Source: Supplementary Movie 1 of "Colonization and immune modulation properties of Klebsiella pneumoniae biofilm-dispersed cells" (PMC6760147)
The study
The authors compare K. pneumoniae cells that left a mature flow-cell biofilm spontaneously (biofilm-dispersed) with free-living planktonic cells and biofilm-embedded cells, looking at metabolism, surface colonization and interaction with the host.

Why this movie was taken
It is a competition assay. Equal proportions of the two populations were seeded together in a chambered glass slide at 37 °C. Green (GFP) marks bacteria from planktonic cultures and their descendants; red (mCherry) marks bacteria from biofilm-dispersed populations and their descendants. Single panel, confocal microscopy, ×40 oil objective, one acquisition about every 20 min. The legend says images are the first optical section from the surface, but the frames show a 3D box with a grid. Scale bar 20 µm. The legend states 3 h; the printed clock runs from 0 to about 5 h 33 min, and the last frame shows an empty box, which the paper does not explain.

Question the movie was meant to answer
How do the two populations occupy the glass surface over time when they share it?

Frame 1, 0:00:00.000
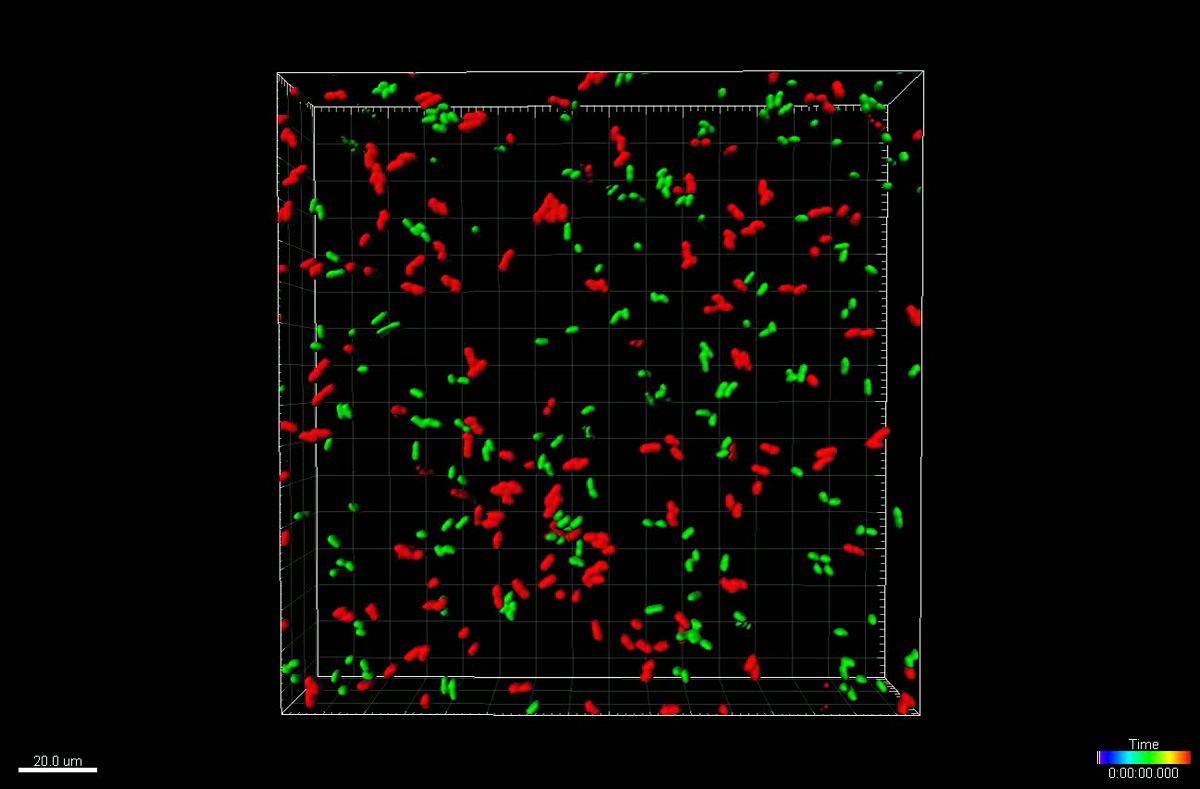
Two populations of the same species, *Klebsiella pneumoniae*, have just begun sharing a bare glass surface, and neither holds it yet. Klebsiella is a capsulated, nonmotile rod (PMC10513181), so cells reach glass mainly by settling and fluid movement. In other work, type 3 fimbriae strongly promote biofilm formation (PMC2911432); attached cells then divide in place, and matrix helps bind their descendants into microcolonies. Mature biofilms also release cells, whose gene expression differs from both planktonic and biofilm cells (PMC4791964). The assay asks whether these dispersed cells (mCherry) colonize better than planktonic cells (GFP). Both inherit their label, so gains in area can come from division, continued attachment or retention.

At time zero, both populations are scattered in similar numbers, roughly 200 cells each, as expected from equal seeding, with about 90% of the glass unoccupied. Many cells lie singly or end to end in pairs, probably recent or unfinished divisions, and both populations include a few groups of several cells. Dispersed rods look about a third longer and thicker, so mCherry starts with about 1.5 times the covered area and its groups look bulkier, though not clearly richer in cells. That could reflect a different growth state, or mCherry brightness and surface rendering. A few cells of both types appear as broken stripes, probably because they are loosely tethered and wobble during scanning. Mixed clusters are few, so contact between the populations is still limited.

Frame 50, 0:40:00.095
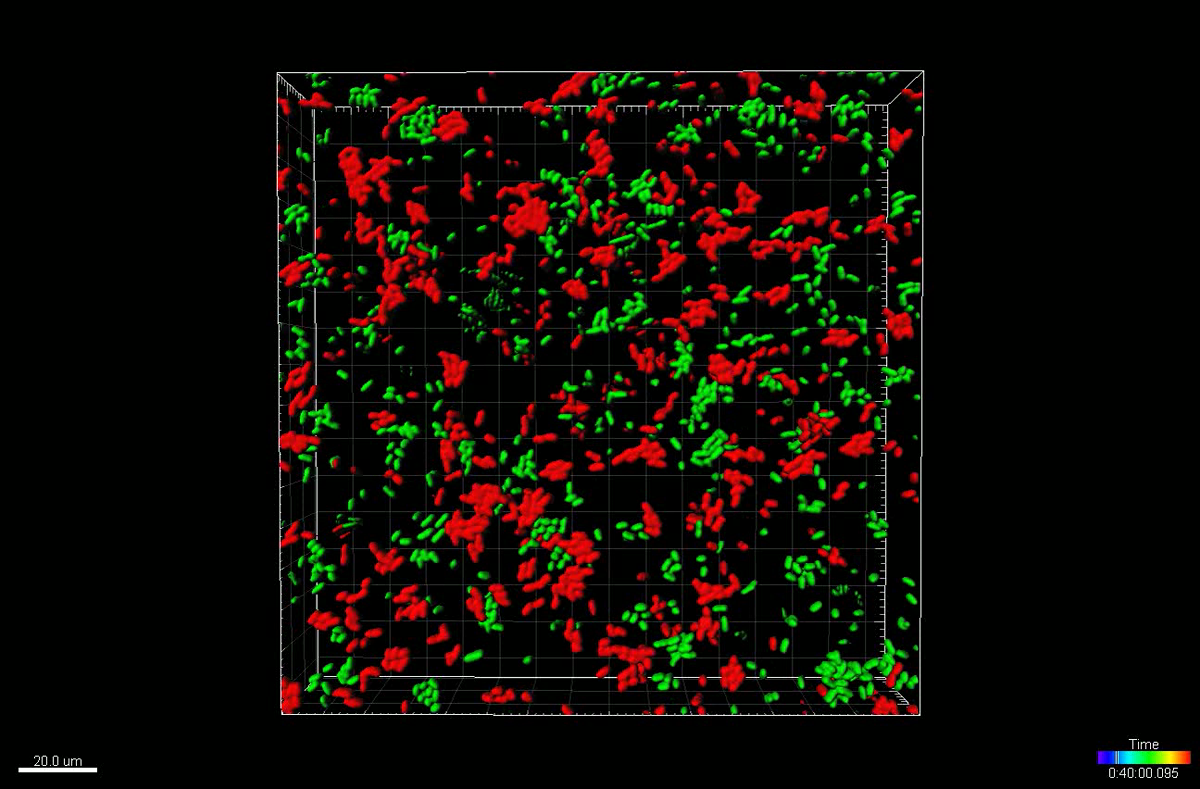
Both populations are now growing into microcolonies where they attached, while more cells keep arriving from the fluid. The founders have mostly held their positions relative to one another: one planktonic group of about four cells has become roughly nine or ten, consistent with one or more divisions in 40 minutes, and the compact dispersed clump near the top has widened around its original site. Division alone does not explain everything, because cells also appear on bare glass. By 20 minutes a clump of dispersed cells, partly striped and so still moving, had landed whole on open glass near the top centre; at 40 minutes dispersed rods sit there as an open group. A striped planktonic group on formerly bare glass is newer and probably not yet firmly held.

The dispersed cells form denser clumps, whereas planktonic siblings often keep visible gaps. This could mean stronger cell-to-cell adhesion or more retained matrix in the dispersed cells, with capsule spacing the planktonic ones, but bright mCherry rendering could also close gaps. Dispersed cells cover about 1.6 times as much glass, essentially the ratio they started with: both populations have expanded about 2.4-fold. So neither is yet winning, and with three quarters of the surface open, competition for space is probably still weak.

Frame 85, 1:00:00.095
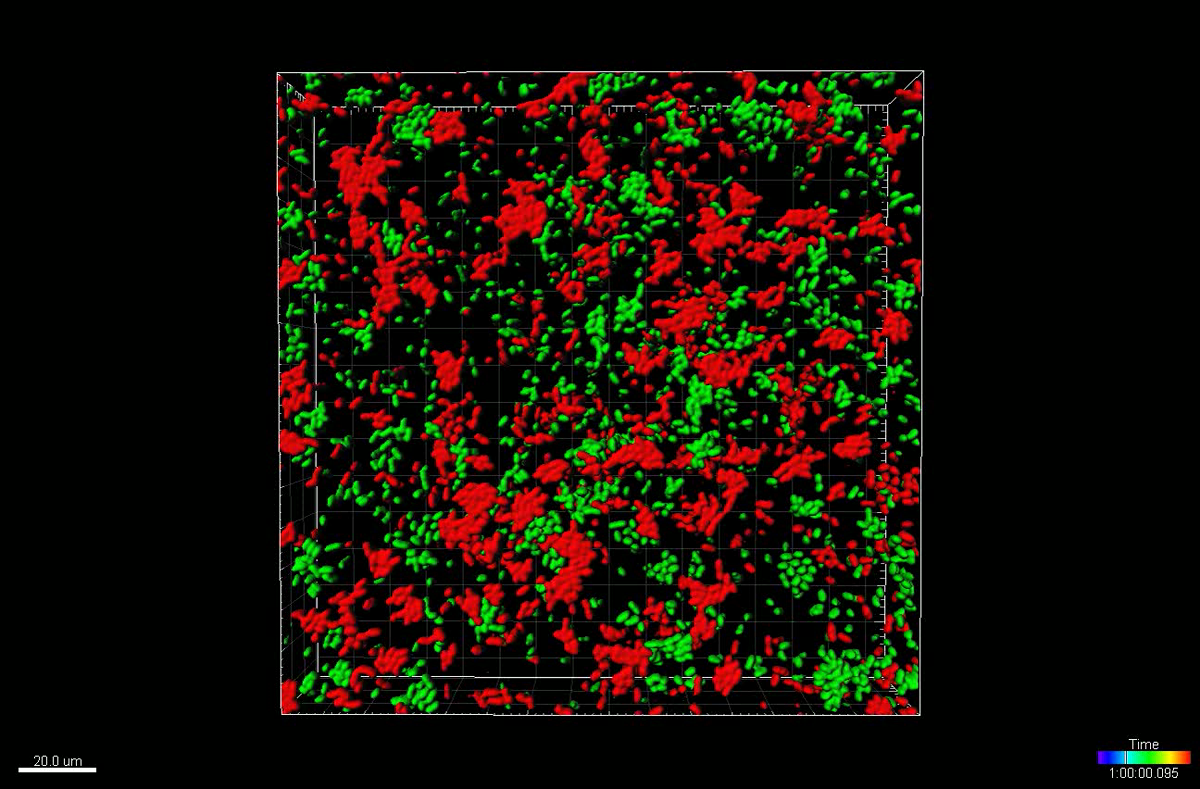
Both populations are filling the glass in two ways at once, and at the same proportional pace: attached microcolonies grow in place, and single cells land between them. The loose planktonic rosette has nearly doubled in the last 20 minutes, from about ten cells to nearly twenty. It held four at the start, which gives a mean doubling of about 26 minutes if few outsiders joined. Dispersed clumps widen too, and neighbouring ones merge into continuous patches. Since time zero both labels have expanded about 3.6-fold, so dispersed cells show no growth advantage yet.

Growth at the colony edges cannot explain the many small, isolated cells of both types now on formerly open glass, or the new group of dispersed cells near the right margin. Most probably settled from the fluid, though a slight focus shift could reveal some. In flow cells Klebsiella biofilm grows mainly clonally with little recruitment (PMC2911432), so settling may matter more here. Isolated newcomers are more often planktonic, which argues against faster settling of dispersed cells. The striped planktonic group has gone, leaving scattered cells, which supports weak attachment. Isolated dispersed cells are now hardly longer than planktonic ones, so their larger size at the start was not a fixed trait. Mixed borders are more common, but neither type is visibly displacing the other.

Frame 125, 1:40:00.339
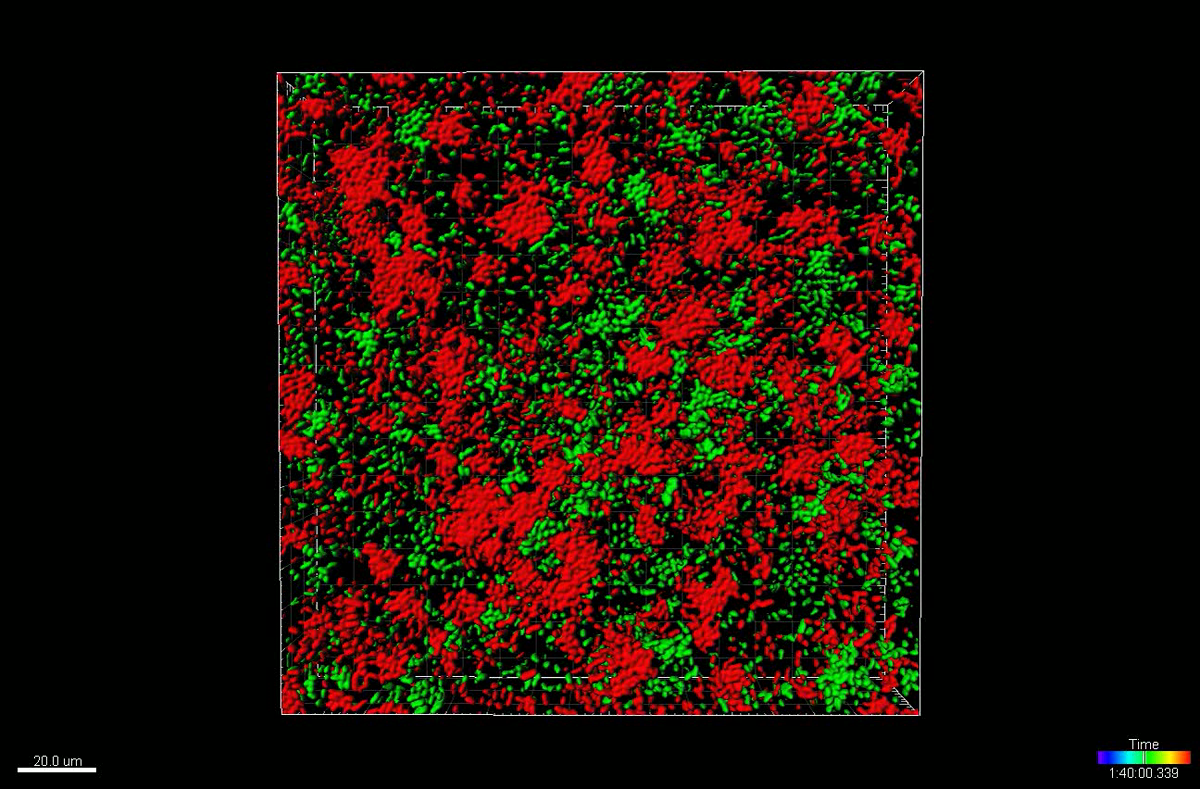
The surface is shifting from open colonization to crowding, and only now does the dispersed population pull ahead. Over these 40 minutes mCherry cover rises from about 23 to 37% of the field while GFP cover stays near 15%, so the ratio climbs from 1.6 to 2.4. Dispersed microcolonies widen around their original sites and fuse, most clearly in the large patch left of the lower centre, while many separate mCherry cells fill the remaining gaps. Planktonic groups persist and many single GFP cells lie among them, but their patches stay smaller and increasingly border dispersed cells. Tight cohesion may help dispersed siblings stay attached; faster arrival is less likely, since few cells of either type now appear far from others.

The planktonic rosette gains few cells in the first 20 minutes, then becomes a broader group of roughly 40, slower overall than in the first hour, though neighbours now blur its edge. Its cells look smaller and both labels slightly dimmer, so a focus or rendering change is more likely than a nutrient-driven shortening and may hide some GFP cover. The dispersed cells seem to be winning mainly by occupying free space first: established planktonic groups are hemmed in, not visibly killed or displaced.

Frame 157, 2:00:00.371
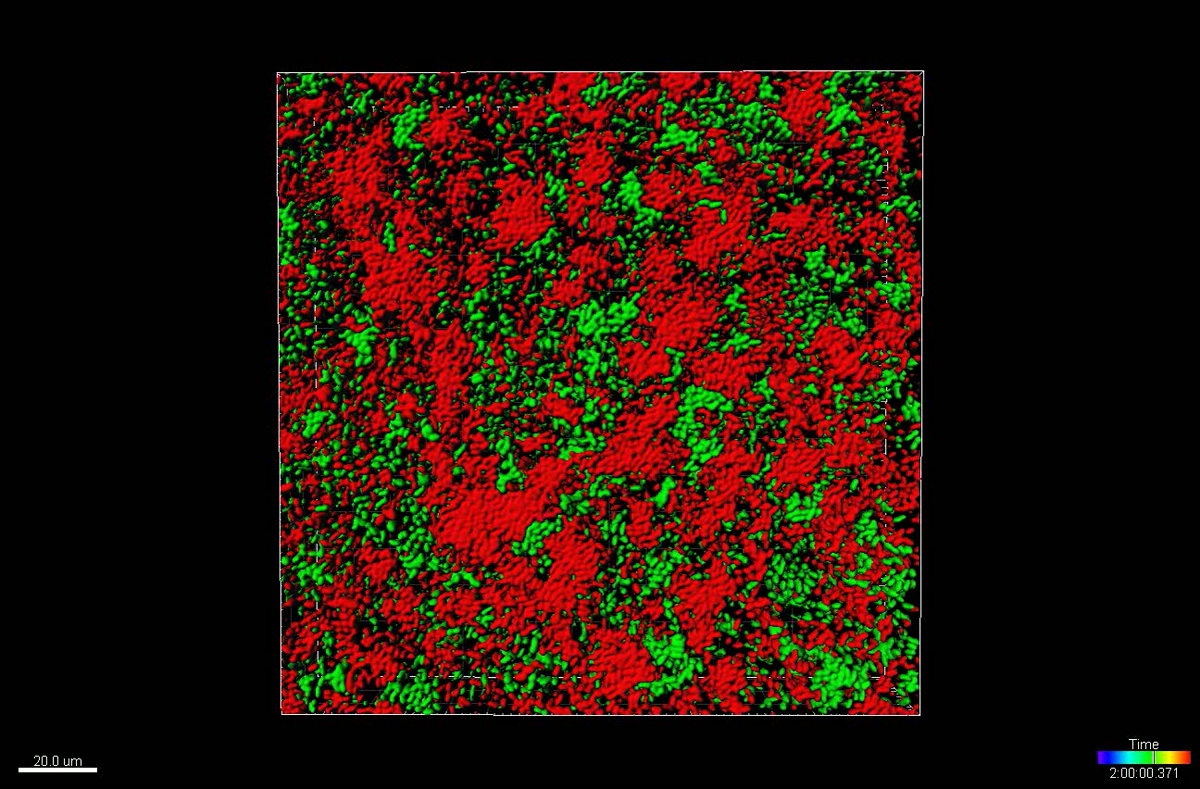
The two populations are now filling the remaining glass together, leaving roughly a third of it visibly open. In 20 minutes mCherry cover rises from about 37 to 46% and GFP cover from 15 to 19%, so dispersed cells take most of the new ground in absolute terms, yet both expand by about a quarter and the balance hardly moves. mCherry cells thicken across the whole field, including the sparse ground at the lower right, and the patch left of lower centre joins its neighbours in a nearly continuous diagonal band. Older dispersed clumps widen only modestly, so much of the gain comes from the many small groups between them, mainly through division of scattered cells.

Planktonic microcolonies hold their sites and fill in: the loose rosette at the lower right is now denser, its cells nearly touching. That weakens my idea that capsule keeps planktonic siblings apart; they may simply have had room. Cells in the rosette look longer and thicker again as both labels brighten slightly, so part of the gain in cover is probably restored focus or rendering. Borders between the populations now abut widely, with no clear sign of either overrunning the other's established patches.

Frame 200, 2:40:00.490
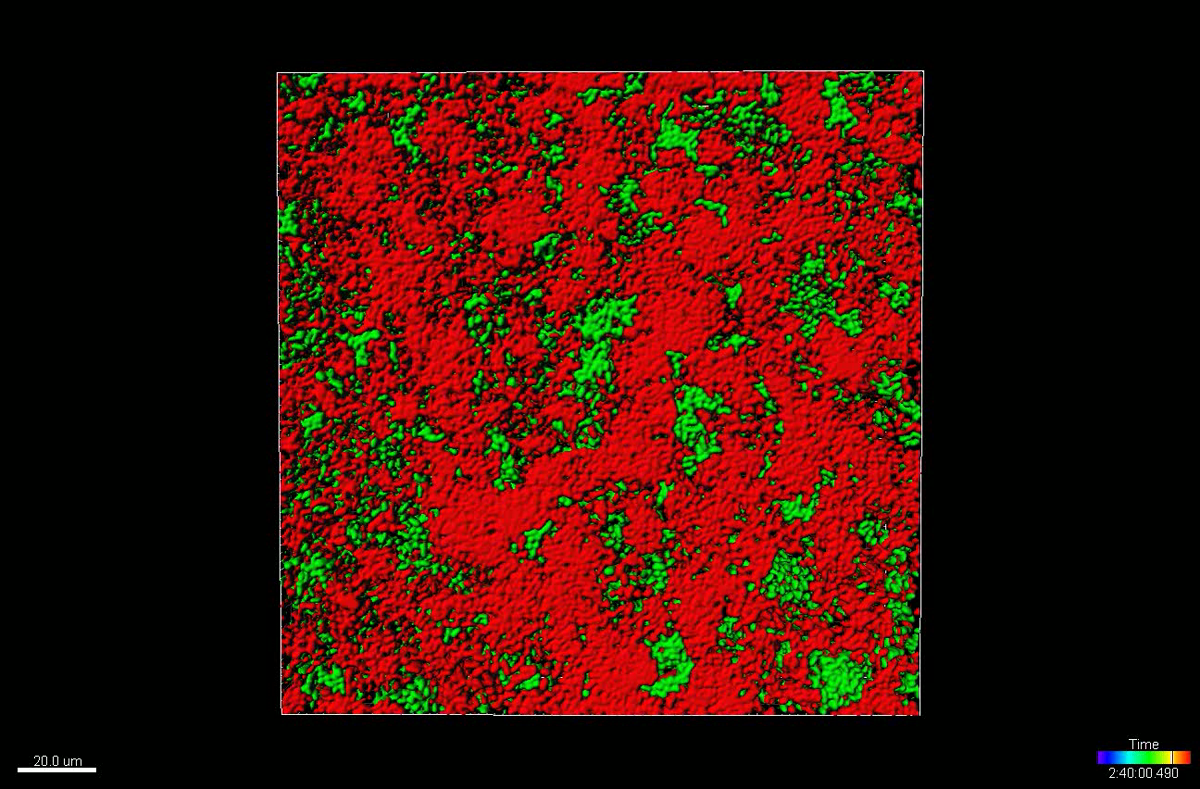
The dispersed population is turning its separate microcolonies into an almost continuous sheet, leaving planktonic cells as enclosed islands. mCherry cover rises steadily from about 46 to 67%, and nearly all of it now belongs to one connected patch. Cells close most remaining gaps across the centre, right and bottom; the left side lags, still porous and mixed. Local division could supply much of this, since each patch borders only narrow gaps, although brighter mCherry rendering may exaggerate the closure.

Compact planktonic groups, including the former rosette, keep their sites but do not widen; hemmed in, their daughters may be growing upward out of this section or being shed. Scattered GFP cells between patches become rarer, and GFP cover falls for the first time, from about 19 to 14%, so my view that planktonic cells are only hemmed in now looks incomplete: isolated cells are losing visible ground. In sparse planktonic areas mCherry replaces well over half of the GFP-covered ground; in the densest, under a tenth. The lost cells may be dislodged, covered or masked by mCherry neighbours. Killing is less likely if the populations share a strain background, because sister cells normally carry immunity to their own toxins. Sibling clustering thus seems to protect a foothold.

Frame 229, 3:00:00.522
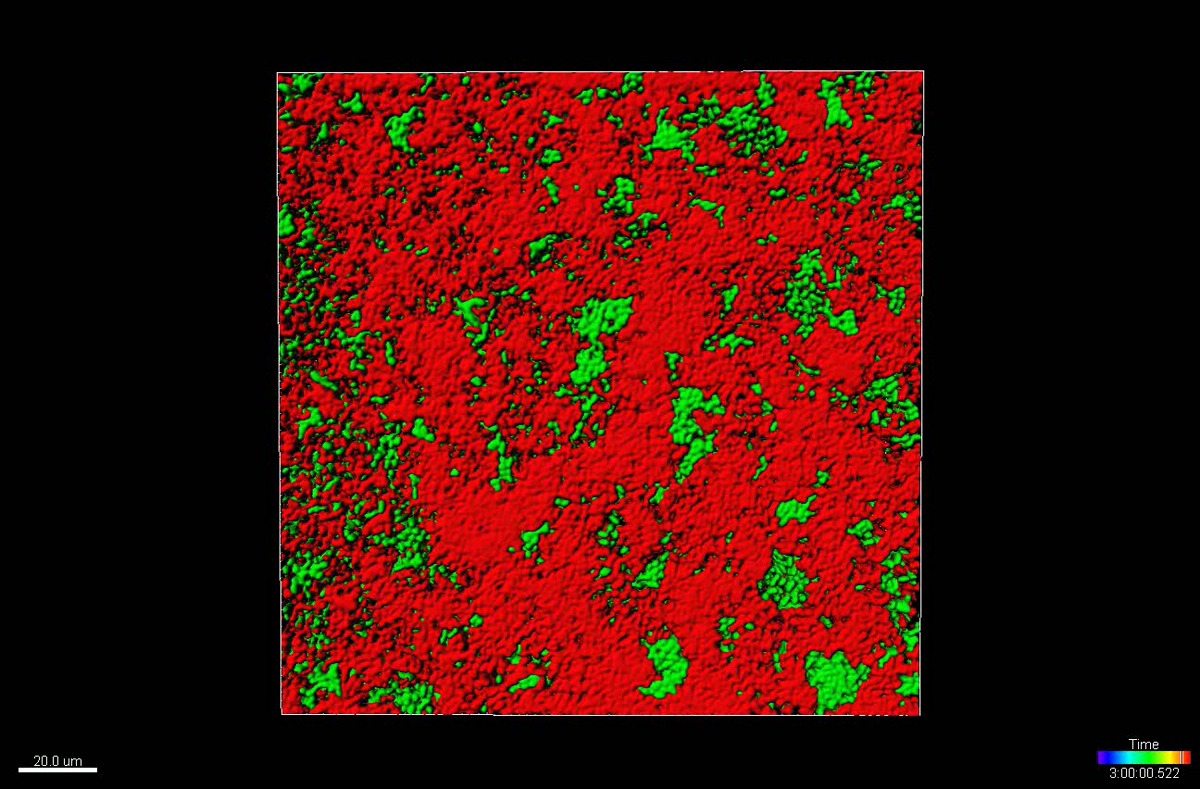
The dispersed population has now nearly closed its sheet over the glass, with mCherry cover rising from about 67 to 74%, and it gains mainly where planktonic cells were sparse. mCherry cells fill in across the upper left and left of centre, which lagged before; only the left margin remains clearly porous and mixed. With little bare glass left, dividing cells probably press on their neighbours, and those with weak anchorage or few siblings around them may be lifted off or covered, though masking by bright mCherry could exaggerate the loss.

My idea that clustering protects a foothold needs refining: a small branched planktonic group near the left side breaks into scattered cells, and the large central patch keeps its core but loses cells at its lower fringe. Looseness alone is not fatal, however. The compact lower-right patches persist almost unchanged, and several looser groups, at the upper right, the right and left of centre, persist or draw together, as if squeezed by their neighbours. Small scattered GFP fragments become fewer while the larger islands regain area. Having enough siblings close by thus seems to matter more than tight packing, probably because fewer cells are exposed at the border. Cells above this surface section remain unknown.

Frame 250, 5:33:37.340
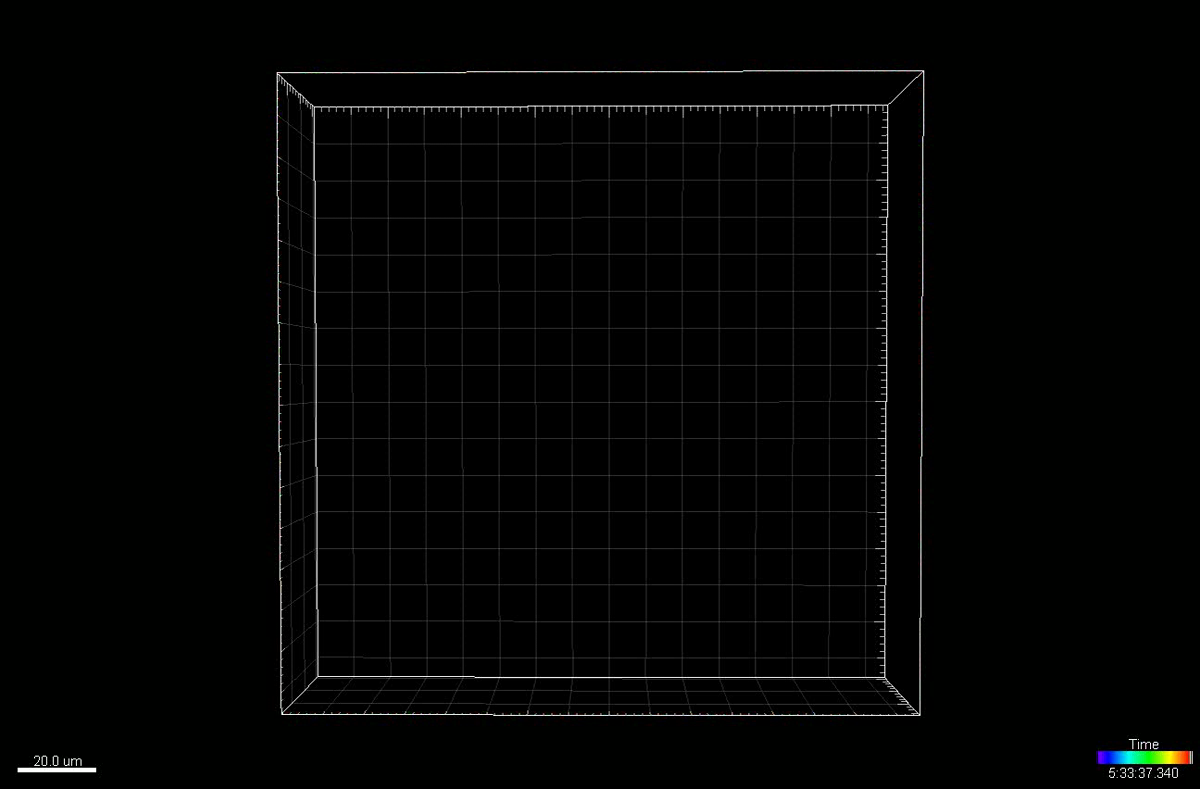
This final frame says nothing reliable about the bacteria; the last biological evidence is the nearly closed sheet at 3 h. *Klebsiella* biofilms can disperse or slough, but a crowded layer would be expected to leave some anchored cells or fragments. Here both GFP and mCherry cells vanish without a single remnant, after a clock jump far longer than the 20-minute sampling and beyond the legend's 3 h. An empty time point or missing surface rendering is therefore more likely than detachment or death, though the gap hides what the cells did next.

At 3 h, dispersed descendants covered about three quarters of the glass and planktonic descendants about an eighth, mainly as islands. From roughly equal cell numbers, that is a clear dispersed advantage in surface cover, but it appeared only after the first hour, as the glass became crowded, rather than from a faster start. The movie cannot separate later division from better attachment or retention. It also leaves open whether the planktonic islands would have survived or grown upward.

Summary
*Klebsiella* colonizes this glass by attaching, dividing in place and settling further cells from the fluid. At 0 h, dispersed (mCherry) and planktonic (GFP) cells are scattered in similar numbers, roughly 200 each; dispersed rods look larger, so they cover about 1.5 times the area. Over the first hour both expand about 3.6-fold in parallel. Founders become microcolonies, and isolated cells, more often planktonic, appear on open glass between them; most probably settled. The balance tips as the surface crowds: from 1 h to 1 h 40 min mCherry cover rises from about 23 to 37% while GFP stays near 15%. Both then gain until 2 h. By 2 h 40 min dispersed cells form a nearly continuous sheet (67%) around planktonic islands, and scattered planktonic cells are fewer. By 3 h the cover is about 74% against 13%; larger planktonic groups mostly persist, some drawing together, while small groups and fringes break up. Crowding probably favours cells with firm anchorage and close siblings, but the mechanism is not visible. The empty last frame is probably a missing time point, not biofilm loss.

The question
The movie answers this partly. It shows clearly how the shared surface is divided: similar scatter at 0 h, mixed microcolonies in unchanged proportion at 1 h, larger fused dispersed patches from 1 h 40 min, and dispersed dominance with planktonic islands at 2 h 40 min and 3 h. Dispersed descendants mainly take open glass first, then ground where planktonic cells are sparse; larger planktonic colonies mostly hold their sites. It does not show why. More settling is not supported, since isolated newcomers are at least as often planktonic during the open first hour. Better retention, later differences in division and upward growth could all contribute. This is one field with no label swap, bright mCherry may exaggerate coverage, and cells above the surface section are unknown.

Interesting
1. Planktonic islands persist while scattered neighbours disappear. Between 2 h and 2 h 40 min, mCherry replaces about two thirds of the GFP-covered ground where planktonic cells are sparsest, but under a tenth where they are densest. Persistence is clear; protection by siblings is moderately likely, because masking could also hit isolated cells hardest. Track single cells in full z-stacks, comparing retention with cluster size and packing, with labels swapped.

2. The dispersed advantage appears only after the first hour. Equal early expansion argues against a simple head start in growth or settling, although dispersed Klebsiella overexpress many translation genes (PMC4791964). Confidence in the timing is high for this field; the cause is open. Repeat at several seeding densities: if crowding drives it, denser seeding should bring the divergence earlier.

3. Planktonic islands do not widen after 2 h, although crowding need not stop division. Daughters may grow upward, shed into the fluid or slow down. Confidence in the stalled footprint is fairly high; its cause is unknown. Combine z-stacks with a growth-rate reporter and counts of GFP cells in the fluid.

